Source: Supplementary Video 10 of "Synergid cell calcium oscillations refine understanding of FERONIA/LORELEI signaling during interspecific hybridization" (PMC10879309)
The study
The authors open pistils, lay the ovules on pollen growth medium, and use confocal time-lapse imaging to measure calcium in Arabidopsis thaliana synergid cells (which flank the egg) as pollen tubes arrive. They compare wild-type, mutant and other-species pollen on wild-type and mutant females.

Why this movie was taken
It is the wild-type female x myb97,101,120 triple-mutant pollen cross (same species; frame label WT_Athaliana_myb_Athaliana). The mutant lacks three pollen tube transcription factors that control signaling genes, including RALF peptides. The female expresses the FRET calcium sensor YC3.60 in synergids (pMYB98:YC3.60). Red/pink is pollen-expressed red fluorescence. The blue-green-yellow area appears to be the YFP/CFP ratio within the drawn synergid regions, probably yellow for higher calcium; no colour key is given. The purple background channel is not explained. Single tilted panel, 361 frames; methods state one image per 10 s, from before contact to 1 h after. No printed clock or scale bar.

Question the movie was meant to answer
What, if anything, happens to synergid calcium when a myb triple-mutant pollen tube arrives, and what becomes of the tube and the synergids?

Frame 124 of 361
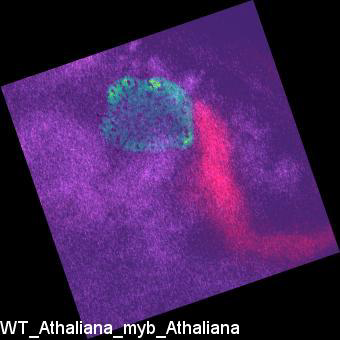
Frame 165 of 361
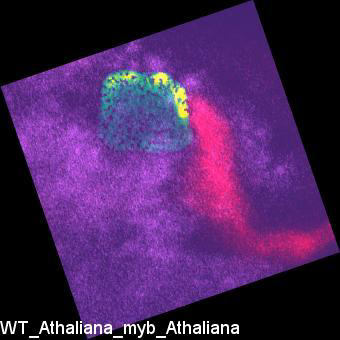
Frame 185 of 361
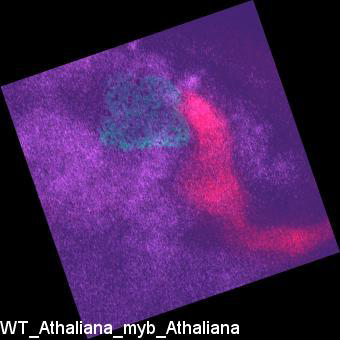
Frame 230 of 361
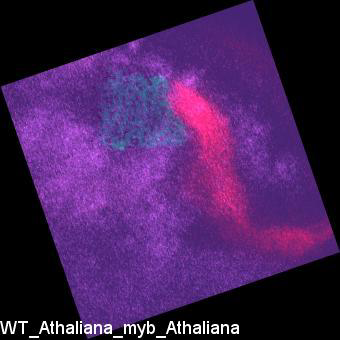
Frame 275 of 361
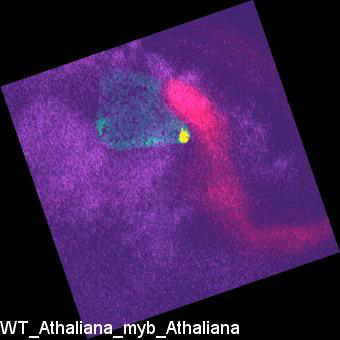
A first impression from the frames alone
Mutant tube sets off a long series of growing synergid calcium pulses with no burst and no terminal collapse. Seen: the ratio is mostly low until about frame 50. It then rises in brief pulses at the border (frames 103, 165) and later in very large pulses around the border and into the interior (247, 278, 319, 350). The tube front stays bright and confined, and the region is still responding at frame 361. Known: wild-type reception normally ends in tube rupture and death of the receptive synergid. Inference: tubes lacking the MYBs still deliver enough signal to start and even escalate the synergid response. The missing step would then lie in the tube's answer or in whatever ends the series, so strong synergid calcium alone does not ensure rupture. One ovule cannot show how general this is.

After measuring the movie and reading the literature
Mutant pollen triggers growing synergid calcium pulses, no burst
In one ovule, a pollen tube lacking three MYB regulators sets off an hour of mostly growing calcium pulses in the two cells beside the egg without visibly bursting; the source paper states the pulses and the missing burst and plots this pulse train, but does not comment that the pulses grow.

Three decisive tests could not be run: raw YFP and CFP, a z-stack, and replicate myb ovules. What follows rests on display colours in one movie.

When a normal Arabidopsis tube arrives, the synergids' calcium pulses until tube and synergid burst. Here a tube lacking MYB97, 101 and 120 arrives instead.

The observation holds. The region gives 21 clear pulses, the last seven averaging 46 units against 17 for the first seven (rho 0.71; 0.45 if weak, noisy peaks are included). An interior disc away from the tube grows from 15 to 43, and nearby tissue barely moves at 18 of 18 pulses checked. The tube front stays bright, advances and indents the cells without a visible flood. The region still responds in the last frame. Growth is uneven, and weak pulses begin before frame 50.

The lower half grows more clearly (15 to 50, p 0.03, uncorrected) than the upper (31 to 42, p 0.13). The upper leads in 10 of 19 pulses, the lower in 7, and 2 are shared. The lower half already leads at frames 52 and 73, which rules out my earlier idea of a silent cell recruited late. What drives the growth is untested.

Pulse heights fall with time in 3 of 3 other pulsing wild-type-female movies, and the wild-type cross ends in a spike and silence. myb pollen on lre and fer gives only 2 and 4 clear pulses, although the lre movie has one large late event. Fading could inflate ratios: yellow patches are saturated and speckled. Between-pulse level and noise do not rise, but the late check used only 12 frames.

The paper already has the main point. It says myb tubes elicit oscillations yet fail to burst, cites this video, and concludes that oscillation frequency and intensity are not the sole determinants of rupture. Fig. 4A's wild-type trace matches this movie's main peaks, including the growth and the change from mainly blue to mainly red. The text does not mention growth. The authors leave the missing step downstream of or parallel to FER/LRE signalling; this movie cannot place it in the tube.

Left as new is one unremarked trend in one published trace. Supplementary Fig. 4A, ten replicates, would show whether it is typical, but was not available here. Denninger 2014 and Ngo 2014 were not read. I score it low.

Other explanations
1. Ratio inflation from fading CFP, background subtraction or red subtraction near the tube. For: saturated, speckled, edge-first patches and background fading. Against: the interior disc also grows; between-pulse green (75.2, 69.8, 71.3) and pixel noise (16.1, 13.4, 15.5) do not rise overall, though the last value rests on only 12 frames; pulse heights fall in 3 of 3 other pulsing wild-type-female movies. Decisive test, raw YFP and CFP, cannot be run. About 20% as main cause of the growth.
2. Cell movement, focus change or fixed boxes over a region reshaped by the tube. For: the region narrows and the tip moves. Against: brief pulses return to baseline, and tissue nearby does not pulse. About 10%.
3. Delayed but otherwise normal series, with burst after the hour. For: wild-type interaction lasts 16-58 min; signal rises before the wild-type burst; myb tubes burst at low rates in pistils. Against: authors saw no burst in live myb imaging. About 30%; not testable here.
4. Out-of-plane burst. For: one plane. Against: no terminal spike and silence as in the wild-type movie. About 5%.
5. Ovule-to-ovule variation, not a myb effect on growth. For: 1 myb movie against 1 per control, and replicate traces unopened. About 60% for the contrast with wild type.

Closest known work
PMC10879309 (opened), the nearest: same movie and plotted trace; oscillations, no burst and FER/LRE dependence are reported. Left as new: only the unremarked growth within one trace and its stronger expression in one synergid half.
PMC3836714 (opened passages): myb triple-mutant tubes overgrow; citing a parallel study, sperm discharge and synergid degeneration are defective. No synergid calcium imaging in passages read.
PMC4160995 (opened passages; review): wild-type synergid oscillations start on tube contact and last until burst, FER/LRE dependent; no myb pollen.
PMC8622735 (opened passage; review): MYB97/101/120 subclade; no oscillation passage returned.
PMC4412406 (opened): only a Ngo 2014 reference returned.
Denninger 2014 (PMC4143946) was not in the open collection, and Ngo 2014 was not read, so earlier reports of amplitude growth in wild type cannot be excluded.

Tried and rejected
An automatic mask lost most of the cell before frame 240 and was replaced by fixed boxes. A low-threshold list of 39 peaks mixed in noise and was replaced by prominence >=8; its weaker trend is reported. Absolute amplitudes were not compared across movies because colour scaling differs. 'Late recruitment of the second synergid' was rejected on recheck: the lower half leads at frames 52 and 73. The lre x myb event at frame 353 was not pursued.

